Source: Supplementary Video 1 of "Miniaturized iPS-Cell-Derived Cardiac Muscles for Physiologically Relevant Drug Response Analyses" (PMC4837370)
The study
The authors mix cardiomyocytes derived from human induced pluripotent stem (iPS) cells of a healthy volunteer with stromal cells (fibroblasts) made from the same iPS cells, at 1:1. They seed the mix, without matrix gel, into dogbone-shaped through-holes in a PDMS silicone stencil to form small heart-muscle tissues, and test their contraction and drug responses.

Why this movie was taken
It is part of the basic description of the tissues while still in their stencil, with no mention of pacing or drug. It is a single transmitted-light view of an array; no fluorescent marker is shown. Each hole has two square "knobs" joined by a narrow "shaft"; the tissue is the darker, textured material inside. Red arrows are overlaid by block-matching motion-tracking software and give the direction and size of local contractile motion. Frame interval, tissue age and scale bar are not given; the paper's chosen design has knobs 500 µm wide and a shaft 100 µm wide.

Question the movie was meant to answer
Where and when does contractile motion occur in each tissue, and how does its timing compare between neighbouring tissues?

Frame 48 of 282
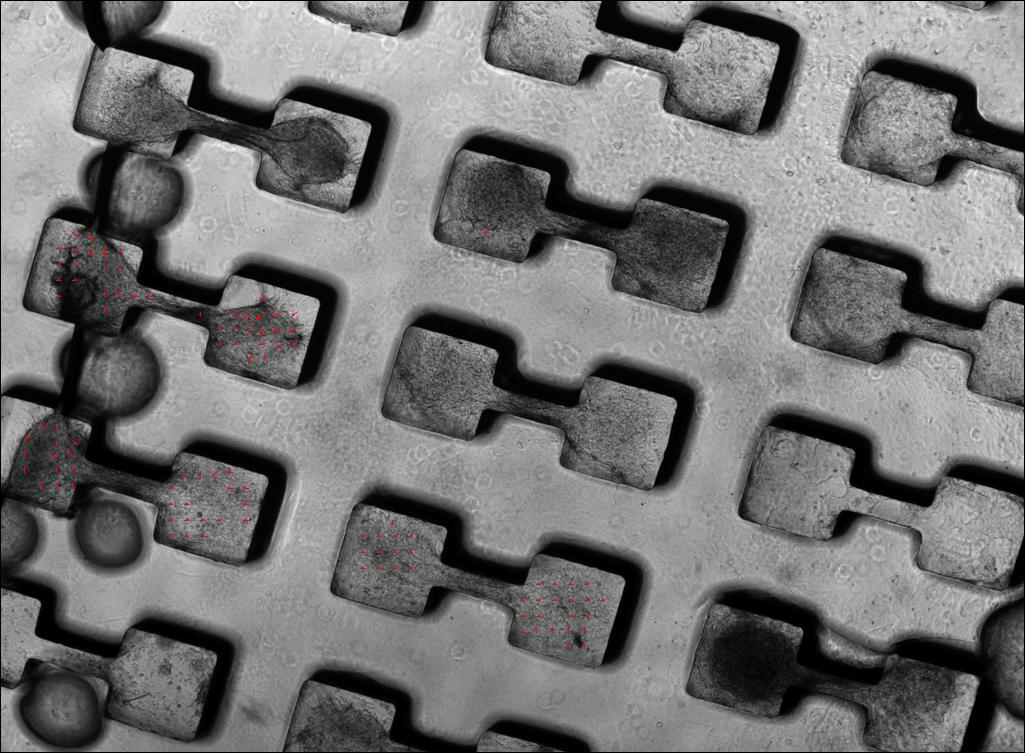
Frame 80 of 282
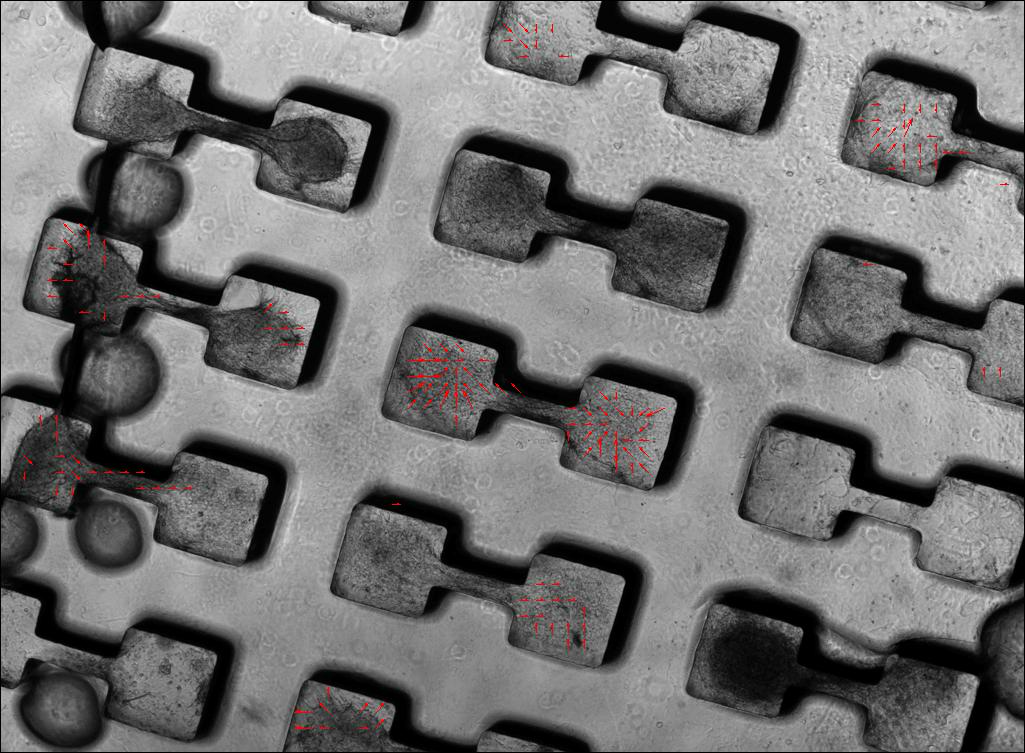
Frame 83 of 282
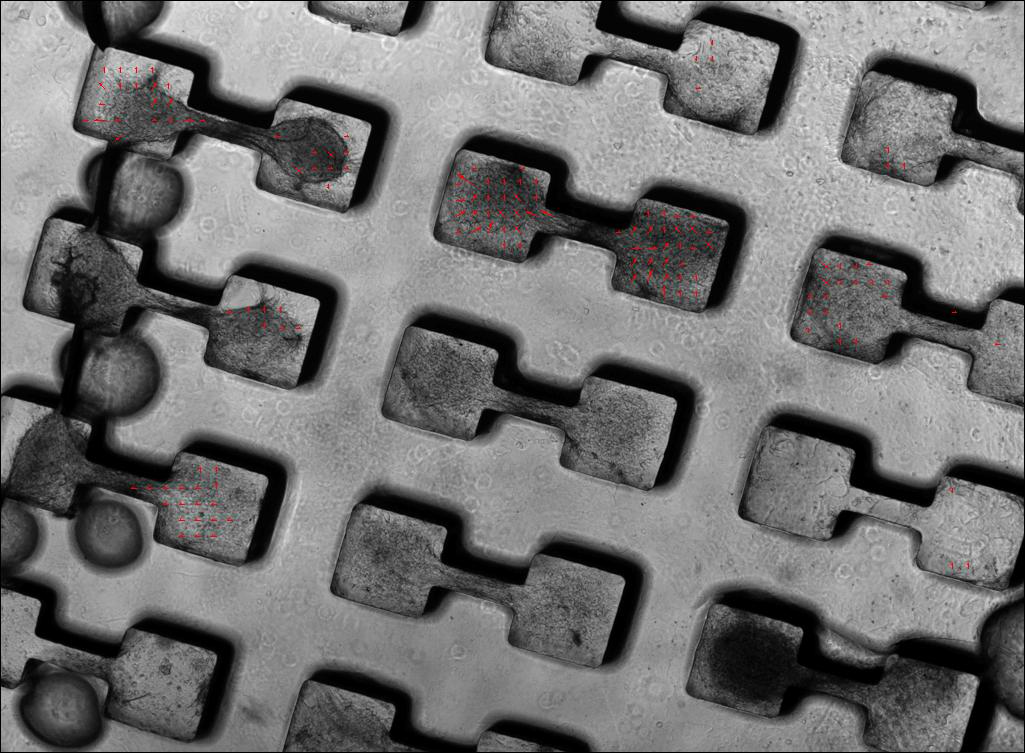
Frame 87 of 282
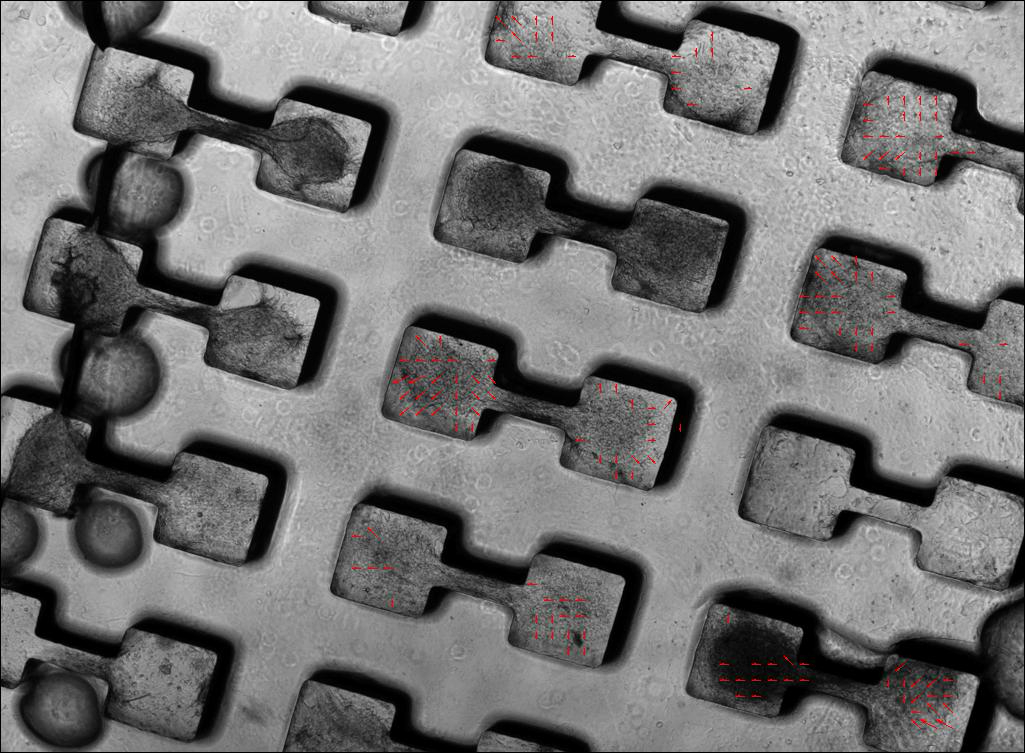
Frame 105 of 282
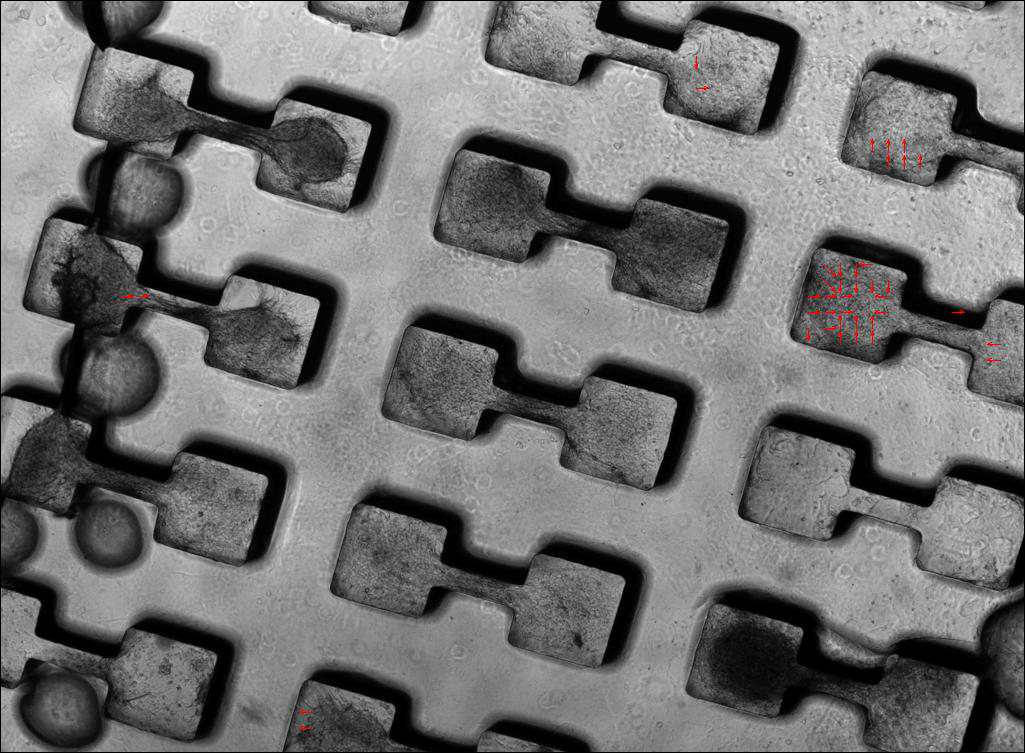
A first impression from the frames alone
Irregular beats of the darkest muscle resemble Wenckebach block: short delay, longer delay, dropped beat. From the onsets in the notes, the darkest muscle starts at about 16-17, 43, 82, 108, 151, 194, 219 and 264, and the upper-corner group near 14, 36, 59, 81, 103, 126, 149, 171, 193, 215, 237 and 259. The intervals of the darkest muscle fall into a short class (25-27 frames) and a long class (39-45), with none between. When it answers two group beats in a row, the second delay is longer: about 2-3 then 7 frames, 1 then 5, and 1 then 4. The next group beat is then skipped, and the delay after a skip is short again (about 1, 2 and 1). Lengthening delay followed by block is the established signature of decremental conduction through tissue that has not fully recovered. The knob facing the upper-corner group led both strokes of the 264-271 beat, as expected if excitation enters there. Seeing this between tissues in separate silicone holes would be unexpected. The weak point is the last beat, which follows a skipped beat but has a delay of about 5. A private pacemaker of about 26 frames that sometimes pauses could also give two interval classes.

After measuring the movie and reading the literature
Heart-muscle tissue skips beats of its neighbours
In one array, a tiny lab-grown heart muscle that its makers called independent beat 8 of 8 times within about 0.1-0.6 seconds after a neighbouring group and left 4 of the group's 12 beats unanswered, which suggests a weak link across the silicone, but does not prove the classic Wenckebach form of block.

The muscle in question, D, sits just left of a group of muscles in the upper right corner. I measured when each contraction starts after masking the overlaid arrows and removing flicker. The reader's timing holds. D beats eight times, with gaps of 25-28 or 38-44 frames, while the group beats every 22. All 8 D beats fall 2-9 frames after a group beat; 4 of 12 group beats go unanswered, with no partial twitch.

The direct tests of a link, pacing the group or cutting the gap, cannot be done here. The test of Wenckebach-type conduction that can be done does not support it: delay shortens with recovery only weakly (p = 0.18), and shuffled trains confined like D show as much about half the time, because delay is arithmetically part of recovery. All 3 back-to-back pairs do lengthen and are followed by a dropped beat, but delays after a skip are 1.9, 4.2, 2.7 and 5.9 frames, so they are not reliably short.

Coupling of some kind is better supported. D is locked to the group, p = 0.007 after allowing for choice of partner, and no single beat carries this. All 7 answered group beats with known history came 19 or more frames after D's last beat and all 4 skipped ones 18 or fewer; shuffled trains match both this and the narrow delays in 3-4%. The bottom-right muscle beats on every second group beat, 6 of 6, which chance periods match in 0.15%. Silicone between D and the group moves with both, even when D skips, while plain silicone does not. Small motion in other gaps, and a weaker association of D with muscle E1, count against a clean story. An earlier gap test found D's motion but not the group's.

What is seen is timing, skipped beats and movement on the silicone. Whether the link is electrical or mechanical, and made of cells, is untested. A private pacemaker in D, reset by its neighbours as in human heart spheroids, would look the same, and the facing knob's quarter-frame lead cannot settle it.

The paper plots D: Fig. 3A looks like this field rotated and Fig. 3B trace 2 matches D's first four beats. There it is set against a left-hand muscle as evidence of independence. Heart cells following through fibroblasts with delay and intermittent failure are known. What is new is one array in which tissues reported as independent appear partly coupled; the other movie neither repeats nor refutes it.

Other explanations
1. D is its own pacemaker, reset by the group (modulated parasystole), about 35%. For: a phase response in which a stimulus either delays or triggers the next beat is measured in human iPS cardiac spheroids (PMC12900431) and would also give a recovery threshold and two interval classes. Against: needs delays of 12-18 frames if D's own period is about 26. It needs coupling too; not separable with 8 beats.
2. Private irregular pacemaker, no coupling, about 25%. For: few beats, irregular regions in Video 2, E1 association. Against: p = 0.0074 after partner choice, joint test 2.6-4.3%, shared gap motion. A 26-frame pacemaker with simple exit block is contradicted: 38/26 and 43.7/26 are not whole numbers.
3. Mechanical pull through the silicone or a passive sheet, instead of current, about 15%; overlaps the coupled readings. For: the gap visibly moves. Mechanical entrainment of heart cells is known (PMC5797104, abstract only). No test here separates it.
4. Artefact (arrows, flicker, repeated frames) in the timing: under 3%. The gap motion alone might be elastic, optical or compression spread; E1 and plain silicone are at null level, but small effects in other gaps keep this open.

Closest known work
Nearest opened: PMC3123623: cardiomyocytes joined by fibroblasts on a chip follow one another with delays that grow with the number of fibroblasts (11 ms over two) and sometimes lose synchrony. Same: weak bridge, intermittent following. Differs: far shorter delays, connection built on purpose, no beat-ratio pattern in passages read. 
PMC4837370 (source, opened): same movie; plots D; claims independence.
PMC12900431 (opened): phase resetting and 2:1 locking with human iPS cardiac spheroids and models; supplies the main rival; driven on purpose.
PMC10891142 (opened): simulation; fibroblast-linked myocytes give delays, intermittent response, few 1:1 regimes.
PMC10932571 (opened): later micro-heart-muscle paper; passages found do not treat coupling between neighbours.
PMC5797104, PMC4886689: abstracts only.
Searches for Wenckebach in engineered tissue gave only clinical cases or unrelated papers. What is left as new: unplanned coupling with skipped beats between tissues in separate holes, in a platform reported as uncoupled.

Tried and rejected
Delay-recovery correlation as proof of decremental conduction: shuffled trains reproduce it. Knob lead as proof of entry site: too small. First gap test with time-shifted beats: U2 effect not significant in the two D-U2 gap boxes (p = 0.088, 0.244) and in none of the other gaps, although D was (p = 0.008, 0.002); the test window covers much of the short U2 period, so I used beat-averaged maps and a joint fit with control gaps. Interval shuffling for the regular muscle G gave weak p (0.05-0.12) because shuffling keeps its period; random-period null used instead. Median-only background removal spread a false U2 correlation over the whole field and was not used as evidence. Repeated footage and stage shift: none. The first script for a check stopped on an error after the locking tests; the rest was rerun as a check.

